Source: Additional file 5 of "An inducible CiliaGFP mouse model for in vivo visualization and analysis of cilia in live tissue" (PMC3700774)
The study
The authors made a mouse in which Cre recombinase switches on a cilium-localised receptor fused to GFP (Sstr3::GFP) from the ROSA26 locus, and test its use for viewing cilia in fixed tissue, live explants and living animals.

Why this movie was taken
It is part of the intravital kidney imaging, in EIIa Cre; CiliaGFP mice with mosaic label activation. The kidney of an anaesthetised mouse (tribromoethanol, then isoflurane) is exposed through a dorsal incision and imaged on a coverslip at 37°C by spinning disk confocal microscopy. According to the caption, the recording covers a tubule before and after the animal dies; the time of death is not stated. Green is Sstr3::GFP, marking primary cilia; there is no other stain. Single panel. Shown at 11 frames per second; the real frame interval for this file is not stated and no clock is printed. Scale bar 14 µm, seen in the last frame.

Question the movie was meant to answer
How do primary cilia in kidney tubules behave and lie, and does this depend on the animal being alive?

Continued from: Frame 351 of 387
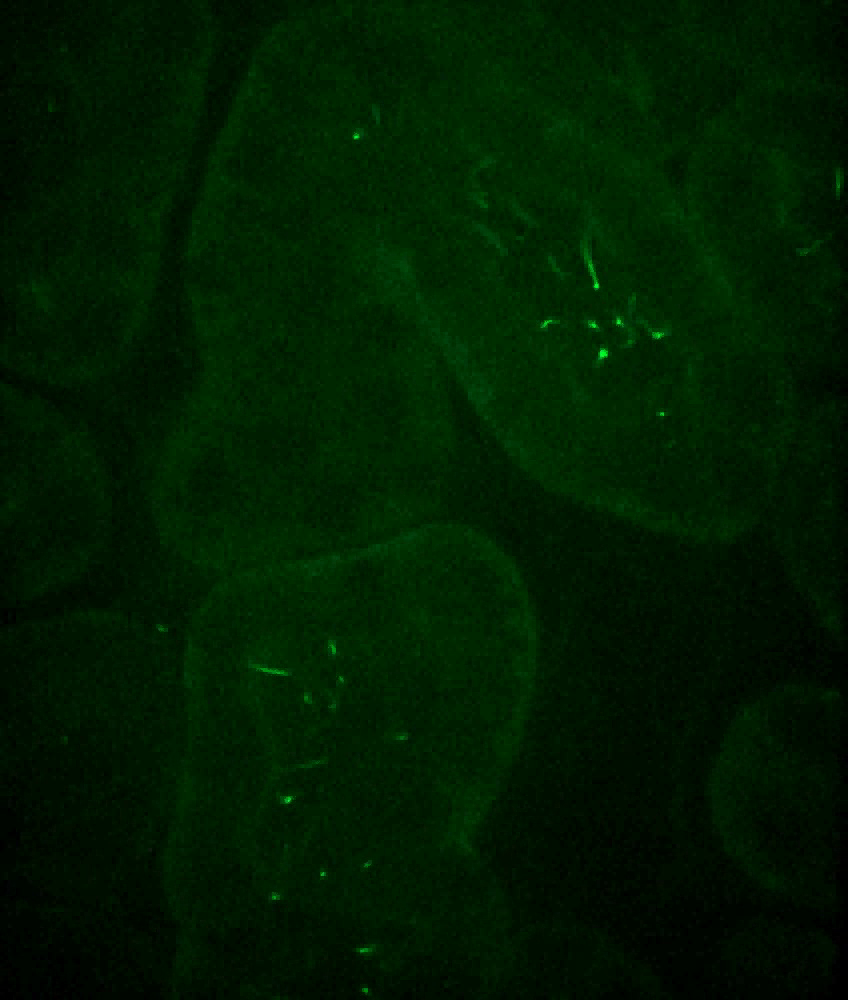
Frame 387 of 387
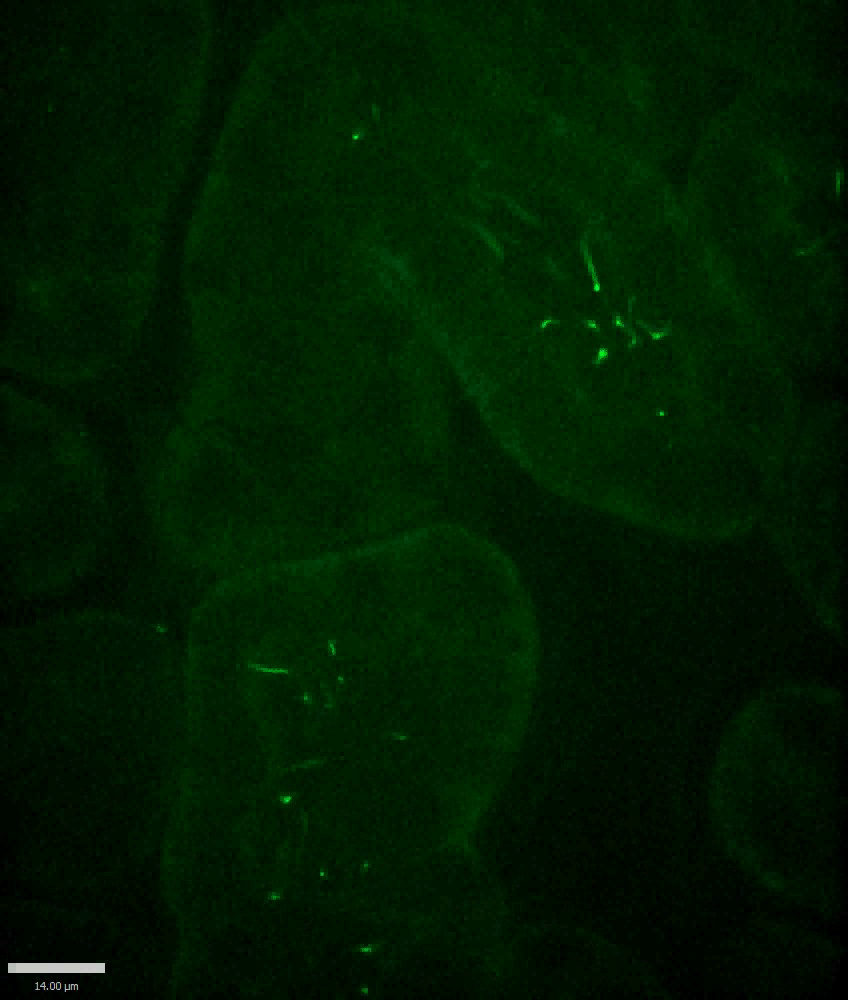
The cilia are at rest: every shaft I can follow keeps its place and nearly its angle to the end of the recording, so neither a fluid push nor tissue movement is displacing them. In the upper tubule the cilium above the cluster stays a single rod leaning toward the cluster, about 7 µm long in projection by the scale bar, and the cluster keeps its low hooks. The faint cilia farther up only vary slightly in brightness, and tubule edges soften a little, probably from slight focal drift.

The resting cilia point in different directions, even among neighbours, which suggests that anchorage and intrinsic curvature now set their posture. The upper tubule's hooks and rod are the same ones the cilia fell back to after each early pulse, so that posture needs no flow to hold it. Since the single burst in the upper tubule, no stroke of that kind has returned in either tubule; the later changes of view were shifts in depth. This long stillness, after dozens of regular swings, fits loss of the heartbeat and filtration at death, and passive cilia that lie still without them. The animal's state was not recorded, however, and a steady flow too weak to bend cilia remains possible.

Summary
Kidney tubule cells hold primary cilia in the lumen, where moving urine can bend these passive rods. In a living animal, blood pressure drives filtration, and a weak or slow heartbeat can make tubular flow pulse. Sstr3::GFP shows the ciliary membrane. Times are frame numbers, because the real interval is unknown.

From frame 1 to about 137, cilia in both tubules swung together around fixed bases, roughly once every three frames early and every two and a half later. They were thrown toward one side and returned each time to the same posture, while the tubule outlines stayed put. One breath-like jerk of the whole kidney (9-10) stood apart from this rhythm. The shared swinging then failed: the lower tubule gave one last clear swing alone (142) and the upper tubule one last burst alone (150-153). After that no cilium swung again. From 199 to 203 many more cilia appeared because the plane of view moved deeper. Smaller depth shifts followed (about 209-221, 299-305, 310-348). Through 387 the cilia lay still with mixed orientations.

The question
The movie answers this largely, though not to proof. Tubule cilia are anchored, flexible rods that are straight, curved or hooked. Early on they swing synchronously, even in two tubules; later they lie still in a posture closely matching one extreme of the swing (155-169). So the swings were probably pulses of flow followed by elastic recoil, imposed by the living body rather than made by the cilia. The heartbeat is the likeliest driver: other accounts of this mouse report back-and-forth motion at reduced heart rate (PMC3700750). In the paper's companion recording of oscillating cilia the swing takes about four frames, or about 6 per second if its 26 frames per second is real time. That is near the heart rate of anaesthetised mice, about 415-440 beats per minute (PMC10290602).

The pulses stopped between 137 and 153, the best estimate for failure of the circulation. Death itself is unmarked, flow was not measured, and the swing is so fast compared with the frames that its true rate cannot be read here.

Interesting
1. The two tubules swung in step until about 137, yet their last movements were separate (142 below, 150-153 above). Filtration pressure may have failed in each nephron at a different moment, or the burst may be a local release of pressure. Confidence in the separate timing is high, in the cause low. Recording the electrocardiogram and arterial pressure during imaging would test this.

2. One lower-tubule cilium was oblique and curved at 204, turned by about 25 degrees to lie nearly crosswise by 298, then stayed within about 10 degrees of that. Slow relaxation after falling pressure could explain it. Confidence is low, because tissue tilt could alter its projection. Tracking its full length in 3D alongside a filtered fluorescent tracer would separate these.

3. Many cilia have one bright end, but not always the same end. In the upper cluster it is the fixed base, while in the long cilium above it is the free tip that sweeps to and fro. An end pointing along the optical axis or lying in better focus explains this more simply than Sstr3::GFP enrichment at one place. Confidence is moderate. Super-resolution imaging with basal-body and axoneme markers would measure receptor density along the shaft.

